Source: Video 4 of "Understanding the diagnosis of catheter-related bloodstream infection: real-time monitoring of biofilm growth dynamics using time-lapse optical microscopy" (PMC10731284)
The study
The authors grow biofilms of five reference strains (one yeast, four bacteria) on small poly-L-lysine-treated silicon disks, as a model of a catheter surface, and film them live to compare biofilm thickness and cell dispersal between species.

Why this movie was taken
The file has no descriptive caption. From the file order and cell shape it is most likely Enterococcus faecalis ATCC35186, in TSB with 1% glucose at 37°C; E. coli is not fully excluded. Optical microscopy, 63x glycerol objective, no fluorescent marker; single grey panel. Filming began after 1 h of shaking with the cells; bacteria were recorded at 1 frame per minute for 17 h, but which part these 15 frames cover, and their spacing, is not stated. No clock is printed. Scale bar 15 µm. A white circle in the last frame is an annotation added by the authors.

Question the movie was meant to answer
How do the cells on the disk and in the surrounding medium change over time, and do any cells attach, leave or move, singly or in groups?

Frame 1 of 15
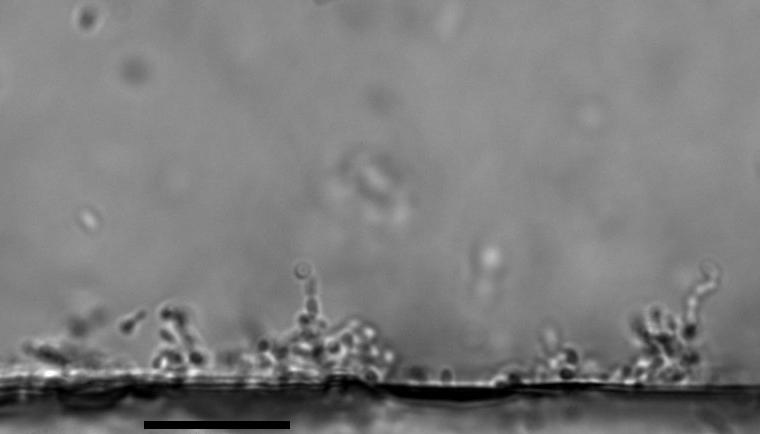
The bacteria are building a young biofilm on a silicon disk seen edge-on, with the surface as a dark line below and nutrient broth above. The cells are round to ovoid, roughly 1 µm across, and joined in pairs and short chains. That fits Enterococcus faecalis, which divides by building a cross-wall and often leaves daughters linked, better than rod-shaped E. coli. In other work, enterococci attach through surface adhesins and pili, then hold together with matrix containing extracellular DNA and polysaccharide; none of this is labelled here, and poly-L-lysine's positive charge probably helps the first cells stick. E. faecalis has no flagella, so movement through the broth should come from Brownian motion, flow, settling or the pull of attached neighbours.

At this point colonisation is patchy. Cells form separate clusters several µm high, with nearly bare disk and a few single cells between them. Two chains project about 10 µm into the medium, anchored only at their bases, so they are candidates for swaying, further growth or breaking off. Blurred single cells and a loose group lie in the broth outside the focal plane, a possible source of new attachment or a product of earlier release. The film will test how cells exchange between these attached and suspended populations.

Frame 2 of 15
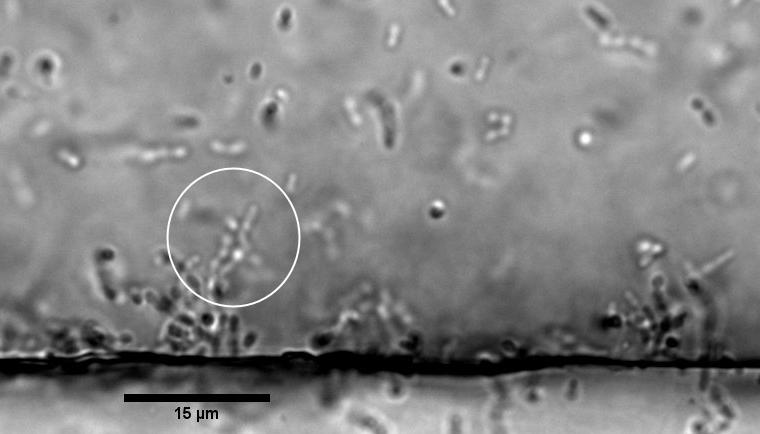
The broth has become a well-stocked population of its own: where frame 1 had a few blurred cells, there are now dozens, mostly pairs, with some chains of about four to six cells and one foursome. Division without full daughter separation would produce these forms, supporting *E. faecalis*, although a few smooth, elongated bodies are too blurred to exclude rods. Growth in the glucose-rich medium, release from the disk and drift into view could all contribute; no detachment is seen directly, and the interval is unknown.

On the disk, growth remains patchy. The field and focus have shifted, so I can't match individual chains to frame 1. Cells in the circled group form a loose, branching array of chains reaching about 15 µm above the surface. Division with incomplete separation, or capture of passing chains, probably built it. With few visible contacts at its base, it is a plausible candidate for release as a group. Cells apparently below the surface line are probably reflections in the silicon.

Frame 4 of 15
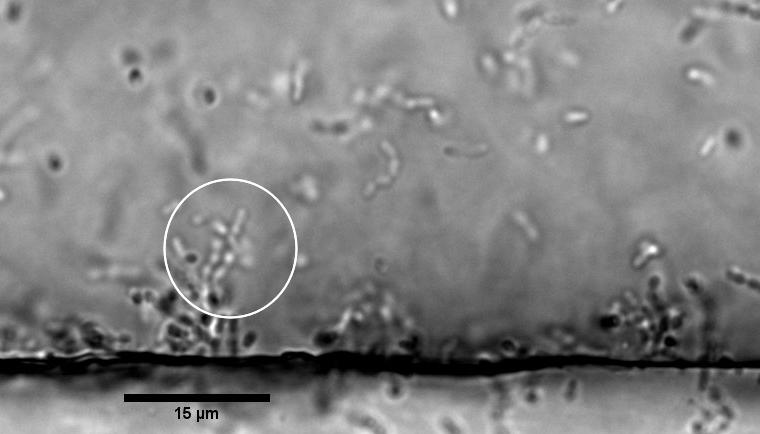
The circled chains are behaving as a flexible, tethered group. They partly leave focus and then return with nearly the same branching pattern, their tip displaced by about 1 µm, while two strands still run down into the basal cluster. Brownian forces or weak flow probably bend them, with cell-cell links holding against the pull. This keeps them a candidate for release, but they have not detached.

The chain beside this group has lost its upright outer end from view, while the cells at its base remain. The end may have broken off or swung out of the focal plane; no departing fragment can be followed.

Cells packed against the disk hardly move and show no clear division, so the interval is probably short compared with a doubling time. The suspended pairs and chains, by contrast, are replaced almost entirely from frame to frame. Drift through the focal plane explains that turnover better than growth, and none is seen to attach durably.

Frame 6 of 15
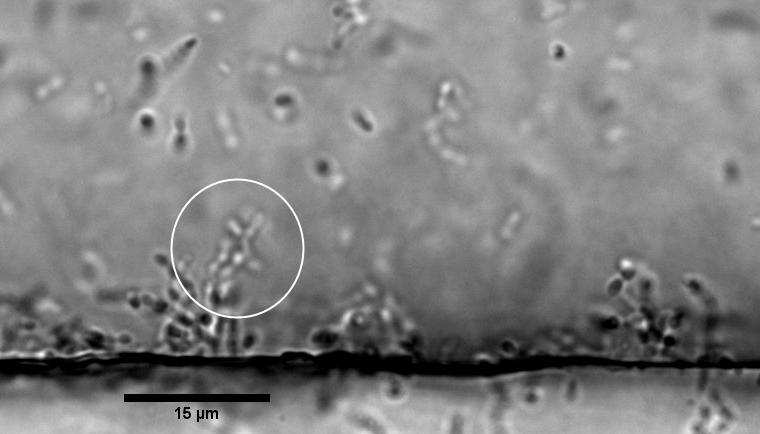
The circled chains are now leaning further in one direction, along the disk and away from the neighbouring chains. Their tip moves by about 2 µm, with most of the shift late in the interval, while the cells packed at the base stay put. The branching pattern holds, so the group is moving as one linked unit. Weak flow would explain a steady lean better than random jiggling, but a loosening attachment is also possible. Its lower strands still appear to reach the basal cluster, so no release is shown.

A short chain beside the array, last sharp in frame 2, comes back into focus leaning the other way, so attached chains can swing out of view and return. It is not the upright end lost earlier: the row that carried that end still stops short, extended only by a blurred streak, so breakage there remains possible. Cells topping the cluster farther along the disk also rearrange into an arc, most simply by flexing.

In frame 5 a branched chain about 14 µm long passes within about 8 µm of the disk without attaching. It and a beaded chain of six or more round cells are gone by frame 6, strengthening the case for *E. faecalis* and showing that suspended cells also travel in large linked groups.

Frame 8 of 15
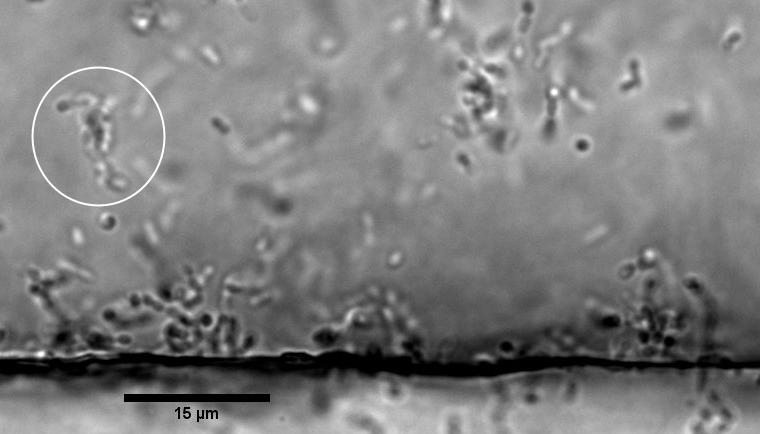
The circled chains have very probably broken away from the biofilm as a group. They first swing back about 4 µm to stand upright, and most of their branching outline is lost. Then the tall array is missing above its basal cluster, and a linked group about 10 µm long hangs in the broth, over 20 µm from the disk. The reversed swing weakens my earlier suggestion of a steady flow-driven lean.

The anchored cells stay behind, so the break probably came at weak cell-cell links above the base rather than at the disk. Shear is a likelier cause than active dispersal, and flow probably carried the fragment. The departure falls between frames and the shape has changed, and other linked groups also drift here, so identity rests partly on the authors' circle. The array may instead have folded down, since a strand now lies sideways near its old base.

On the other side of this cluster, a T-shaped chain about 9 µm tall comes into sharp focus, joined to anchored cells. A blurred shadow stood at the same place from frame 2 on, so it has probably tilted into the focal plane rather than newly attached.

Another large, loose aggregate appears in the broth, its origin unseen. Smooth, rod-like bodies about 3 µm long also pass, keeping the species uncertain.

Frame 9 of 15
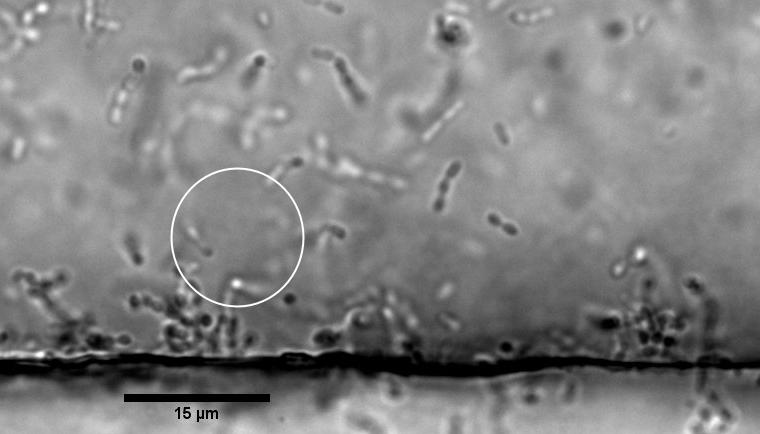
The circled array stays missing, which strengthens the case for release: the space above its basal cluster holds only a short, faint chain and a few cells, with no branching group swinging back as it did earlier. The circle now marks this vacated site. The linked group it marked in the broth has gone, probably carried out of view or focus, so its fate is unknown.

The break spared the base. Cells packed against the disk and two short upright rows keep their places, while the sideways strand has mostly tilted out of focus, leaving one sharp cell at its bend. It is probably a flexible stump, too small to be the whole array folded down.

The other large aggregate has also left, and new pairs and chains fill the broth, without visible attachment. One sharp pair is about 3 µm long with a clear waist, so the smooth "rods" I noted may be blurred pairs, favouring *E. faecalis*.

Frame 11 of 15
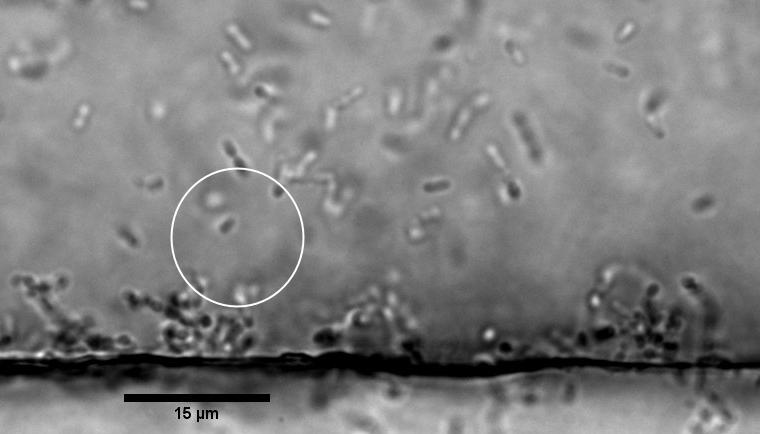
The biofilm keeps its anchored cells but has not rebuilt the lost array. The circled site holds only passing cells and blurred remnants near its base, and the array has now been absent in every frame from 8 to 11, which makes release more convincing than a temporary swing out of focus. The sideways strand has shrunk to a few out-of-focus cells, and the short rows beneath it now look like a tighter clump. The stump has probably tilted or folded down; fresh division is not needed to explain this.

The cluster farther along the disk shows the same flexibility: its upper chain first stands upright, then bows into a loop about 6 µm across, much like the arc it made in frame 5. This time the lower part moves too. A cell at the cluster's flank drops about 1 µm toward the disk and its core rearranges slightly, while the disk and the other clusters stay still. The whole stack has probably tilted on its attachment, so even basal cells are held with some slack.

One cell newly visible beside the disk may be landing, but lasting attachment is unproven. Suspended pairs and chains turn over again. A branched group about 8 µm long drifts beside the vacated site, but cannot be identified as the released array.

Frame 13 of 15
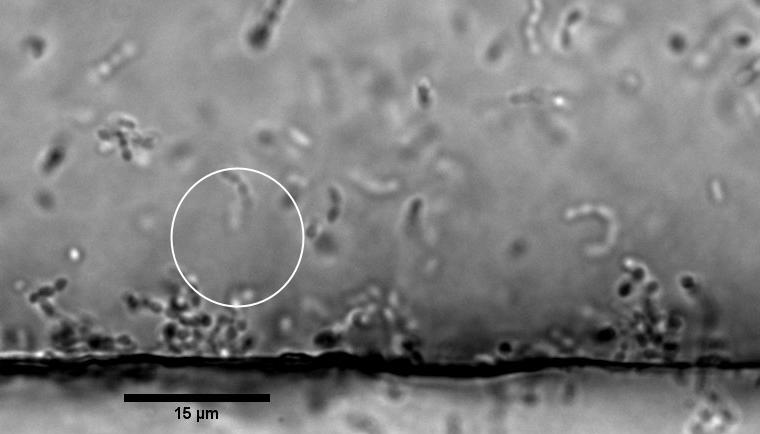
The biofilm's outer chains keep flexing while their attachments hold. On the cluster farther along the disk, the wide loop first tightens into a hook, then returns to a short upright group with a pale curved link down to the cells below. Its tip cells again look much as they did in frame 10, before the loop formed, so the loop probably swung back whole. A curved chain roughly 5 µm across now hangs a few micrometres above it. With the loop apparently kept, this chain more likely drifted in than broke off, and no separation is seen.

The cell I thought might be landing is gone by the next frame, so it did not attach durably. Several faint cells beside that cluster also disappear, either by leaving or by losing focus. At the opposite end of the field, the T-shaped chain's crossbar has swung and partly left view, with its stalk still joined to anchored cells.

The circled site is still not rebuilt; only a faint chain crosses it. A compact branched group of round cells now drifts in the broth, its origin unknown. Its beaded form and the bent chains further favour *E. faecalis*.

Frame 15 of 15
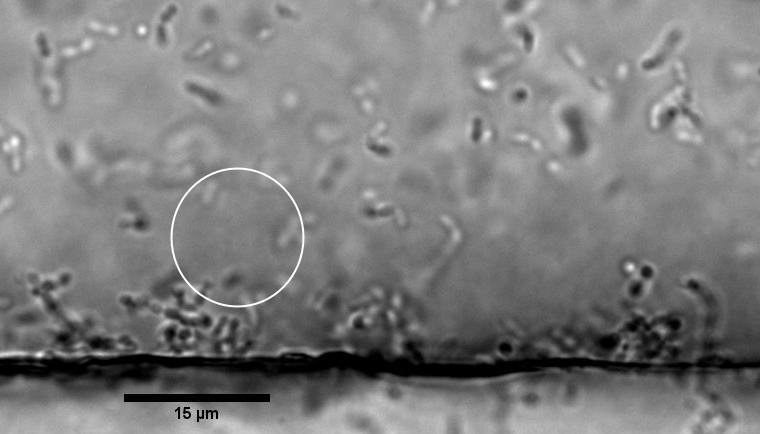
The biofilm ends the film still divided into held bases and loosely held tips. On the cluster farther along the disk, the upright middle of the group drops from view and the base becomes more compact, its cells rearranged, so the stack has probably tilted again. Three tip cells are left up to 9 µm above the disk, over a gap of about 2 µm. They are probably still tethered: bright tip cells have hung over this cluster since frame 2, where they also showed no sharp connection, and a faint curved link was seen in several frames since. Release of a small group is possible but not shown. Beside them stands a curved chain about 7 µm tall, in place since frame 2, and its stalk is now sharper as it tilts slightly into focus.

The hooked chain seems to linger through one frame, blurred and reoriented, before leaving its place. That fits a slowly drifting piece, but doesn't tell where it came from.

The circled site stays empty except for passing cells, with no regrowth over its surviving base. The T-shaped chain is still attached, its crossbar back in view. The film therefore best supports one group release, probably through failed cell-cell links, while no suspended cell is shown to attach durably. Beaded chains make *E. faecalis* much the likelier species: in the same study's film of a rod-shaped strain, sharp cells are smooth, straight rods without beads.

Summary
The bacteria, very probably *E. faecalis*, live here as two populations: clusters anchored to the disk, and single cells, pairs and chains suspended in broth. The study's other films show hyphal yeast, clustered cocci and smooth rods, so these beaded chains fit *E. faecalis* best. Incomplete daughter separation probably makes the chains, so cell-cell links hold the outer biofilm together. No clock is printed, so times are frame numbers.

In frame 1, clusters are patchy and few cells are suspended. By frame 2 the framing and focus differ and the broth holds dozens of cells; growth, release and drift could all contribute. From frames 2 to 7, a branching array about 15 µm tall sways as one tethered unit. By frame 8 it is missing, and a linked group about 10 µm long hangs more than 20 µm above the disk. The base stays, and the array has not regrown by frame 15. Elsewhere, outer chains bend and loop but mostly return. A T-shaped chain, earlier only a blurred shadow, is in focus from frame 8 to the end. Most anchored cells barely move, but the cluster farther along the disk shifts by about 1 µm at frame 11 and rearranges again at frame 15. Suspended cells turn over throughout, with at most a slight rise in number after frame 2.

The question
The movie answers the question partly. It best supports one release as a group: the circled array is tethered through frame 7, gone in frame 8, with a probable fragment in the broth, and absent in every later frame. The break itself falls between frames, and the fragment's identity rests partly on the authors' circle, since other linked groups also drift by. The tip cells above the cluster farther along the disk look detached in frame 15, but they also lacked a sharp link in frame 2, so they are probably still tethered. Attached chains flex, and suspended cells drift without clear self-propulsion. No durable attachment is shown; one candidate at frame 11 is gone by frame 12. Long-term growth cannot be judged without timing.

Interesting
First, the array seems to break above its base, leaving anchored cells behind. Cell-cell links may be weaker than surface adhesion, or bear more load at the tips. In staphylococcal biofilms, transfer under shear also splits the biofilm instead of stripping it whole (PMC5658628). I am moderately sure of the break site, but not of its cause. Controlled flow, faster imaging and DNase or autolysin mutants would test this.

Second, many suspended cells pass the disk, yet none clearly settles and bare patches persist. After early colonisation, clusters may grow mainly by division, or drift may keep contacts too brief. Confidence is low because the film is short and covers one focal plane. Adding differently labelled cells late, then counting mixed clusters, would separate recruitment from division.

Third, chains stand upright, bend and leave and re-enter focus while most bases stay fixed, so a missing tip is not evidence of release unless it stays missing. Flexible links could let tips reach fresh broth but expose them to drag. The flexing is clear; its benefit is speculative. A laboratory *E. faecalis* strain grows mostly as pairs and chains of two to four cells (PMC5542707), so the longer chains here may be unusually prone to drag. Tracking tips at different flow rates and comparing strains with different chain lengths would test whether longer chains shed more often.

